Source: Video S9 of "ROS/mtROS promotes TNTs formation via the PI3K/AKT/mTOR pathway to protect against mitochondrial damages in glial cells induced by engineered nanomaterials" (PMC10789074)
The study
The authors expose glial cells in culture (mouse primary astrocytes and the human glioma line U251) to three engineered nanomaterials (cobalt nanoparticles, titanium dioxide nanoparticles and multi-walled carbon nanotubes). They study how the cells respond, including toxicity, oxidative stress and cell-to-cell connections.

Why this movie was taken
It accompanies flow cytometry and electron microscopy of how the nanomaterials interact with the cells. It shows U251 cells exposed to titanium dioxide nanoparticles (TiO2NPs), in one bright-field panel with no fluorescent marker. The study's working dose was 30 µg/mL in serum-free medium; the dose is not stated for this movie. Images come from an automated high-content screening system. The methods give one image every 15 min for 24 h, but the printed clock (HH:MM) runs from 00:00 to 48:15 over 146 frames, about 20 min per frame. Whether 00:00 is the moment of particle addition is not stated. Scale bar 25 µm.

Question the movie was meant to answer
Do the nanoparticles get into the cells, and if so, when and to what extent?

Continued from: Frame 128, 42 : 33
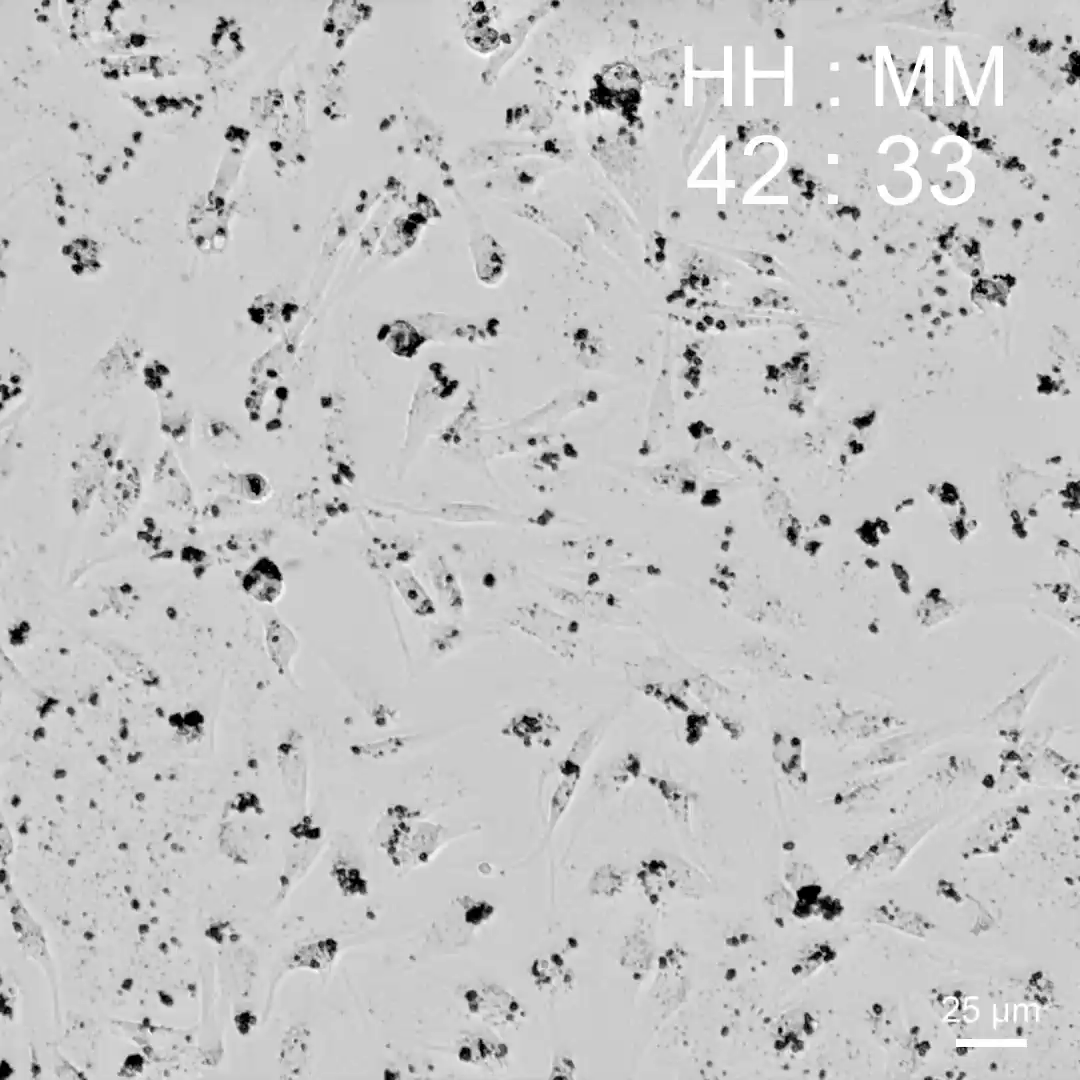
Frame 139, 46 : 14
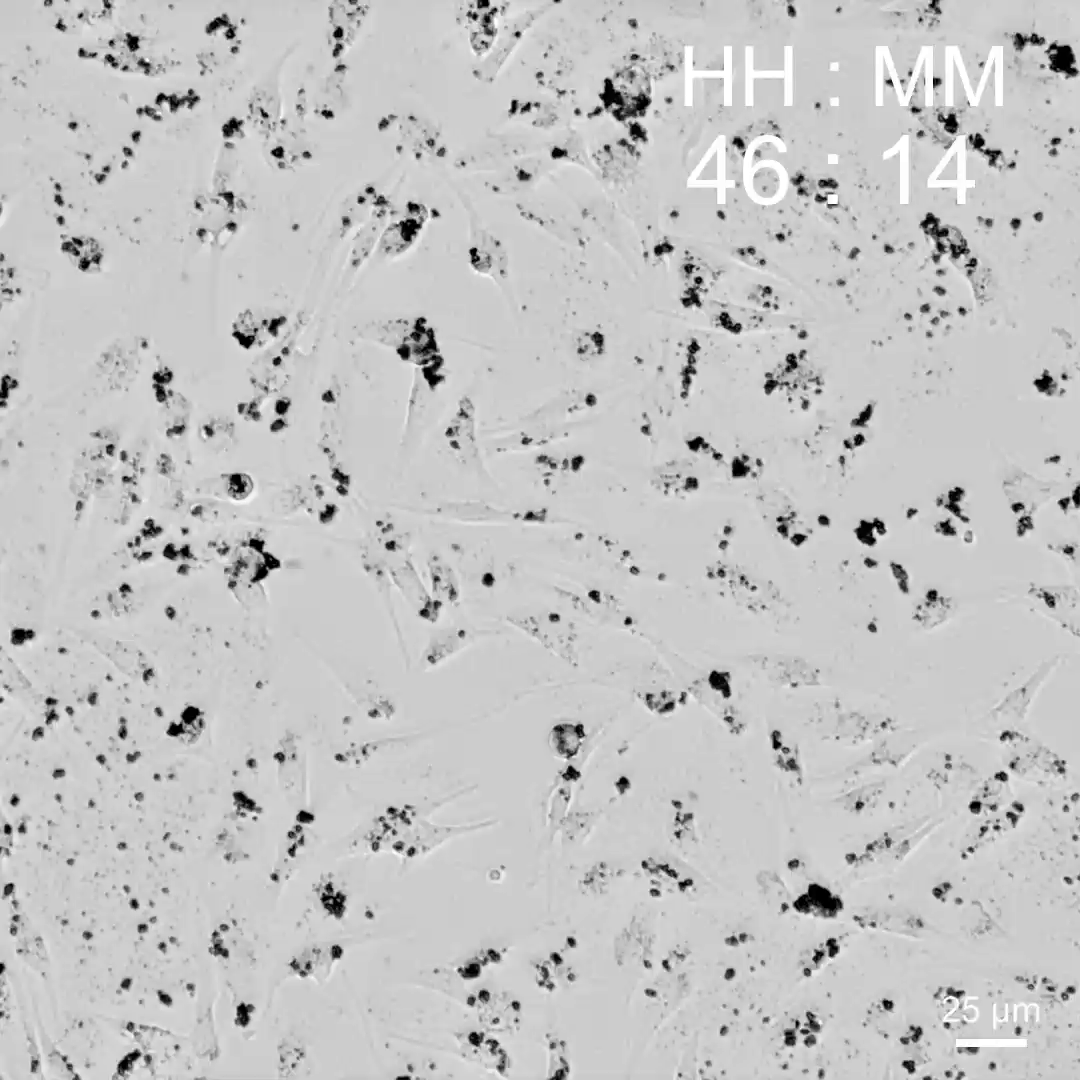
The U251 cells are still contracting, re-spreading and pulling titanium dioxide together. In the left half, above centre, the loaded cell that had been round for about 11 h loses its spherical form at about 44:30. A chain of grains is drawn in from up to about 20 µm away while the clump below closes on it, and by 46:14 they form one dense mass, as expected if neighbours pull on shared, surface-held aggregates.

The rounded cell left of centre flattens from about 43:13 and its load slides to one side, so this rounding was reversible, with no second daughter clear. Just above it, the smaller cell has been a full sphere for about 4 h, with its dark load now near the middle of its outline and a clear rim all round. This fits uptake, although grains on top would look the same, and suggests mitotic delay or injury.

Below centre, a spread cell rounds by 45:34. Its scattered grains first ring the rim, then partly bunch on one side of a smooth body. Another below it keeps grains over its body while extending forked processes, so motility persists. Many grains at the lower left remain uncollected.

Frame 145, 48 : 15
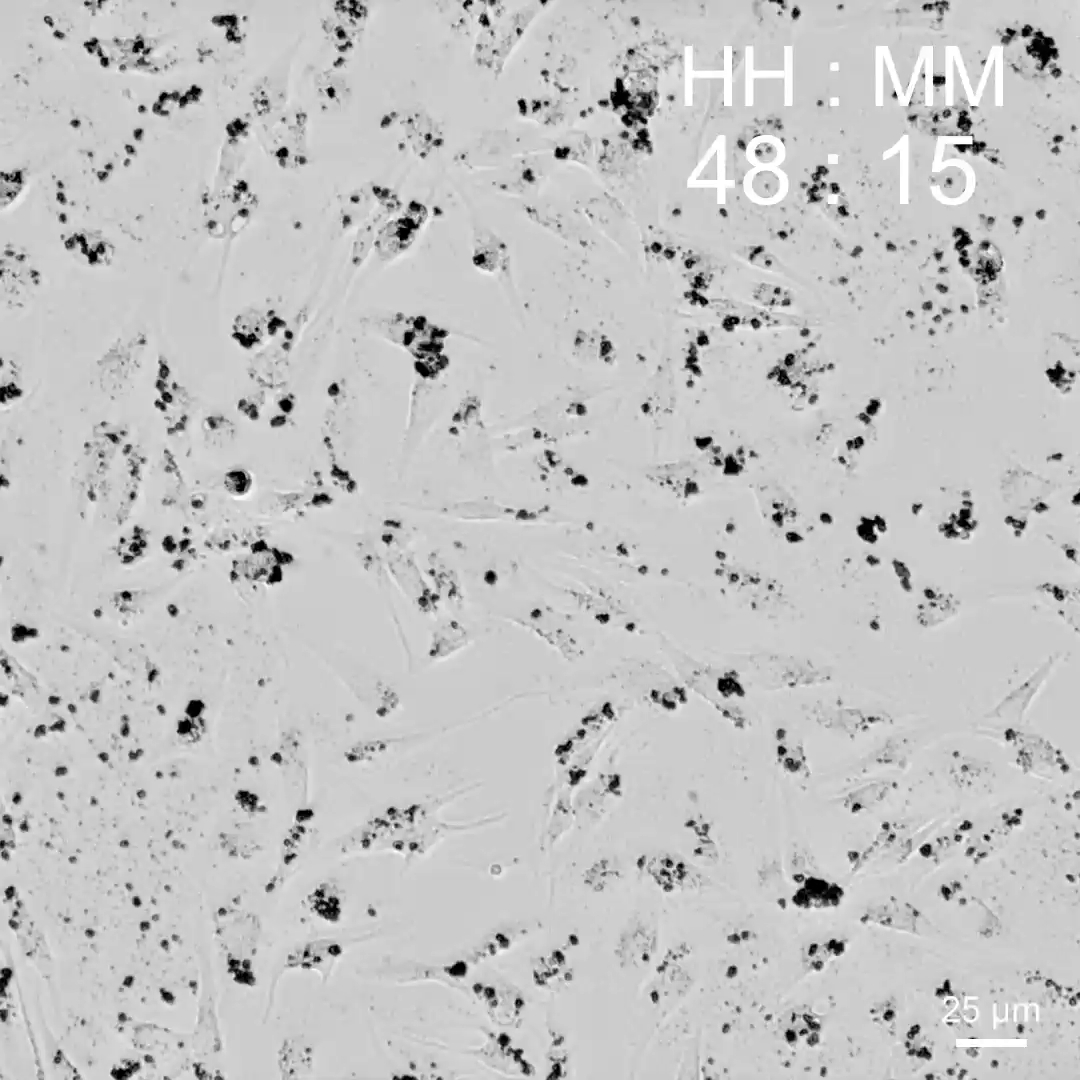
The U251 cells end the movie still rounding, re-spreading and rearranging titanium dioxide. The rounded cell below centre behaves as if dividing: an hour after rounding, at 46:34, it elongates with bright blebs at both ends and its rim grains drawn into a band across the middle. It then flattens to an elongated body with the grains in a row; two daughters are not clear. In the upper right, an elongated loaded cell draws into a bright-rimmed body with coarse grains beside and over it. In the left half, above centre, the dense mass loosens, so its aggregates were packed rather than fused. The cell near the top is still a rounded, granular body above its load, with a neighbour spread against it, so whether it is alive cannot be told. The small cell left of centre has been a sphere for about 6 h.

Overall, capture begins by about 01:40 and reaches many cells, while many grains remain free at the lower left. Loads kept over cell bodies suggest some uptake, but bright field cannot establish when or how much entered. Most cells remain attached and spread, so widespread death is not evident.

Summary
U251 cells act as mobile collectors: they spread, crawl, bind settled titanium dioxide agglomerates and draw them together, probably by actomyosin pulling. At 00:00 grains lie evenly over the floor among sparse, partly rounded cells. Most cells flatten by 03:21, and clumps form against cell bodies from about 01:40. Large clumps (about 19 µm² or more) hold 13% of the dark area at 00:40, 39% by 10:43 and about half at 31:50, while separate grains fall by roughly a third. The total dark area stays nearly constant after the first hours, so material is repacked. Cells haul these loads up to about 30 µm, loosening, sharing and repacking them. From about 04:20 loaded cells round up and furrow. Of about 23 followed, eight end as two bodies, ten look single again, and the rest are unclear. Some stay round for hours, and one furrows after about 9 h. At 48:15 most cells remain attached and spread. At the lower left, where few cells pass, many of the same grains stay in place throughout, so collection needs contact.

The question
The movie answers this partly. It shows association clearly: grains are mostly free at 00:00, gathered on many cells by 10:43, and still carried at 48:15. Entry is likely for some material, because grains stay within smooth cell outlines through rounding and re-spreading, as in the small sphere left of centre after 42:13. Much coarse material is probably on the surface: it juts past rims, slides into caps, and collects at the waist of dividing cells. Capture starts by about 01:40, but bright field cannot time entry or measure its extent, and it cannot resolve single nanoparticles.

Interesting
First, coarse grains repeatedly gather in the cleavage furrow (13:24, 16:25, 19:26, 30:50, 38:12, 46:34). In Dictyostelium, beads stuck to the surface move to the furrow by cortical flow, and large ones slow cytokinesis (PMC6562445). I am fairly confident of the pattern, moderately of a surface location. A surface label with confocal sections, and low-dose latrunculin or blebbistatin, would test it.

Second, about ten furrowed cells look single again. Asbestos fibres in the intercellular bridge (PMC4891019), and internalized 30 nm polystyrene particles (PMC5127043), can make cytokinesis fail and leave multinucleate cells. Confidence is low here: lightly loaded cells do it too, some pairs that looked single later proved to be two cells, and no particle-free U251 movie is available. Nuclear and membrane labels with that control would decide.

Third, loads are shared and split unequally: neighbours pull clumps apart, and in most clear divisions (16:05, 20:26, 30:09) one daughter keeps most large grains. Dose could therefore differ strongly between cells and dilute unevenly. I am moderately sure. Lineage tracking with per-cell side scatter or elemental imaging would test this.

